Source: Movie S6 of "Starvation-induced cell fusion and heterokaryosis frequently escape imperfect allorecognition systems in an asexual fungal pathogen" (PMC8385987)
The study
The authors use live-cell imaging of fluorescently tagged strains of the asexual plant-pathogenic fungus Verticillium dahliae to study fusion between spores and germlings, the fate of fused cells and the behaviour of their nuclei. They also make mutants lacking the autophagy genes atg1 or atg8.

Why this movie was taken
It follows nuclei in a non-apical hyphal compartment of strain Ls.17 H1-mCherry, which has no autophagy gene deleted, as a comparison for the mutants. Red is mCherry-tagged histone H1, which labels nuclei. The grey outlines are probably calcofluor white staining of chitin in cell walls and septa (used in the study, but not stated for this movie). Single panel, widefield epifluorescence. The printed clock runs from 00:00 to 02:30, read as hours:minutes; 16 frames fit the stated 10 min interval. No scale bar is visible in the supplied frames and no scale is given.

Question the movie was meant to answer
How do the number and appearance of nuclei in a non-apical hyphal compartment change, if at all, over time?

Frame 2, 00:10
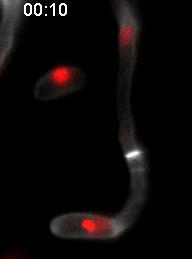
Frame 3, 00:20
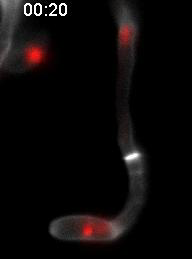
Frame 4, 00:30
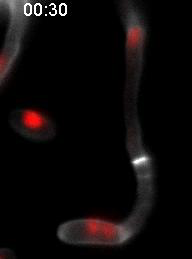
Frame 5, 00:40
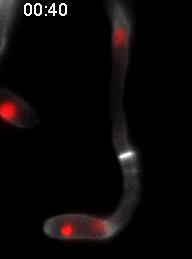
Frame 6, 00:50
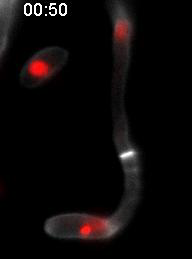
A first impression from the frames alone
A long compact intermediate, then abrupt all-or-none dispersal. Frames: the compact body is present at 00:10 and still small, intense and unsplit at 01:20, then gone at 01:30 with its label already fairly even through the spore lumen. At least 70 min of compact state is followed by a switch shorter than one frame interval, without a visible stepwise dimming. Inference: condensation and final breakdown are separate steps with a threshold between them, such as autophagic-body membrane lysis, late vacuole fusion, or sudden loss of the nuclear envelope. Gradual proteolysis from the surface would be expected to shrink and dim the body progressively.

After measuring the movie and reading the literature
Doomed nucleus roams compact, then suddenly disperses
In one fungal cell, a surplus nucleus was seen as a small bright ball that moved about for at least 70 minutes, then within ten minutes its label spread through part of the cell that is probably the digestive vacuole, while the cell's other nucleus stayed.

What was not tested comes first: S6 has no vacuole, Atg8 or envelope marker, so the mechanism is inferred, and the long lag is one cell.

The spore begins with one blended red mass and by 00:10 holds two objects: a broad nucleus near the germ-tube neck, which survives, and a smaller, brighter body. The observation is right. From 00:10 to 01:20 the body is one unsplit spot in 8 of 8 frames, though blurred in two. It stands clear of the other nucleus in three frames (00:40, 01:10, 01:20), and three measurements of its signal show no fading there. Ten minutes later the spot is gone. Lumen red has risen from 9.7 to 33.5, near its final 35-37, and whole-spore red is 90% of the previous frame, then flat for an hour. This is mainly redistribution. Clipped pixels and overlap leave fading before 00:40, or a small leak, untested.

The body roams 2.9-23.4 pixels between frames while the surviving nucleus moves 0.8-3.2, and its centre always lies in the zone that later fills with haze. That zone spares the spore tip. This suggests, without proving, a body already loose in a large vacuole.

Movie S3 carries sGFP-Atg8. Its doomed nucleus tightens at about 01:30, has a bright Atg8 patch at 01:50 and is dispersed by 02:00. The haze matches the GFP-filled vacuole (correlation from about 0 to 0.71-0.81). So abrupt dispersal occurs in 2 of 2 traceable movies, but the long lag in only 1 of 2. S3 also differs in other ways: its nucleus mostly stays put, an earlier Atg8 peak at 00:20 led to no dispersal, and its total label fell. Neither autophagy mutant shows dispersal; S2 is uninformative.

The best explanation is autophagy of a whole nucleus ending in membrane breach. Whether late fusion or lysis sets the delay is unsettled. A regulatory threshold is unnecessary, because bursting one package is all-or-none by nature.

The paper reports degradation and prints the S3 transition at 100' and 110' (Fig. 6a). Fig. S4 shows a fragmentary route, so the sequence is not universal. In Aspergillus oryzae the sequence was published in 2010: the Atg8 ring suddenly lost, histone label dispersed through the vacuole, and shrunk undispersed nuclei without the Atg15 lipase; whole nuclei in autophagic bodies followed in 2024. What is left is one possibly long-lived, mobile intermediate: a modest lead on a known process.

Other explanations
1. Autophagosome-vacuole fusion is the late, slow step and lysis follows within minutes (about 25%). For: in S3 the nucleus stays at one end of the spore, Atg8 on it peaks at 01:50 (mean 151 against 34-48 in the two frames before) and dispersal follows in one frame; in A. oryzae the Atg8 ring vanishes suddenly and dispersal follows. Against in S6: roaming over the haze zone. Not excluded.
2. Nuclear-envelope loss with release into cytosol (about 10%). Against: haze spares the tip and is vacuolar in S3. No envelope marker, so not excluded in S6.
3. Gradual surface proteolysis (about 5%). Against: no decline at 3 clear points. Caveat: clipping and protease-resistant mCherry could hide digestion of H1 itself.
4. Focus, drift or display artefact (under 5%). Against: the spot never returns in 7 frames, label is kept, the surviving nucleus stays visible.
5. A stray floating conidium over the spore (under 5%). Strays do drift past and at 01:10 the body touches the outline. Against: present in the spore in 8 successive frames, then its label appears as spore haze.
6. A regulatory threshold: not testable here. Bursting one package looks all-or-none without one.

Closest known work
Nearest: PMC3004950 (opened, passages), Aspergillus oryzae 2010. Same: live imaging of Atg8 rings around whole nuclei; the ring 'suddenly disappeared', followed by dispersal of H2B-mDsRed throughout the vacuole. In delta-Aoatg15 nuclei stayed as shrunk structures in vacuole-like compartments and dispersed label was never observed, which is essentially the test the first reader proposed. Differs: multinucleate species; no label quantification or long roaming intermediate in the passages read.
PMC11335778 (opened), A. oryzae 2024: whole nuclei in autophagic bodies accumulate in delta-Aoatg15 vacuoles by fluorescence and EM; no time course in the passages read.
PMC3308974 (opened, passages), Magnaporthe: spore nuclear breakdown needs macroautophagy; no dispersal kinetics in the passages returned.
PMC10453639 (abstract only): Atg15 lyses vesicles in the yeast vacuole.
LEFT AS NEW: a compact roaming stage of at least 70 min with no measured fading over its last 40 min, in V. dahliae, 1 cell.

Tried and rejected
- Two-Gaussian fits after dispersal (frames 10-16) swap components; not used.
- Body intensity in frames 2-4, 6 and 7 is unreliable because of overlap (16.2k-28.3k in a check, 10.2k-28.7k); it neither supports nor refutes fading.
- Lumen red of 8.2, 14.0 and 9.7 at 00:40, 01:10 and 01:20 could be partial leakage. It does not rise steadily and fits halo plus chroma compression, but a small early leak is not excluded.
- In my first draft the mobility comparison used the surviving nucleus only after dispersal; it has been redone over the same frames and holds.
- S3, against a simple picture: its nucleus reads 20.5k-34.4k before dispersal, a focus-like fluctuation, so no fading test is possible; area falls from 280 to 211 px at 01:30. Atg8 also peaks on it at 00:20 without dispersal for another 100 min. Region red falls from 63.3k to 39.3k at dispersal, so label conservation does NOT repeat there. Frames 1 and 2 are identical.
- In S5 the spore nucleus drops below threshold at 02:40 and returns: brief disappearance alone is not evidence of breakdown.
- S2 viewed: not usable.
- Searches for long-lived mobile nuclear bodies or condensation-then-lysis found no direct match; ten or fewer searches cannot prove absence.

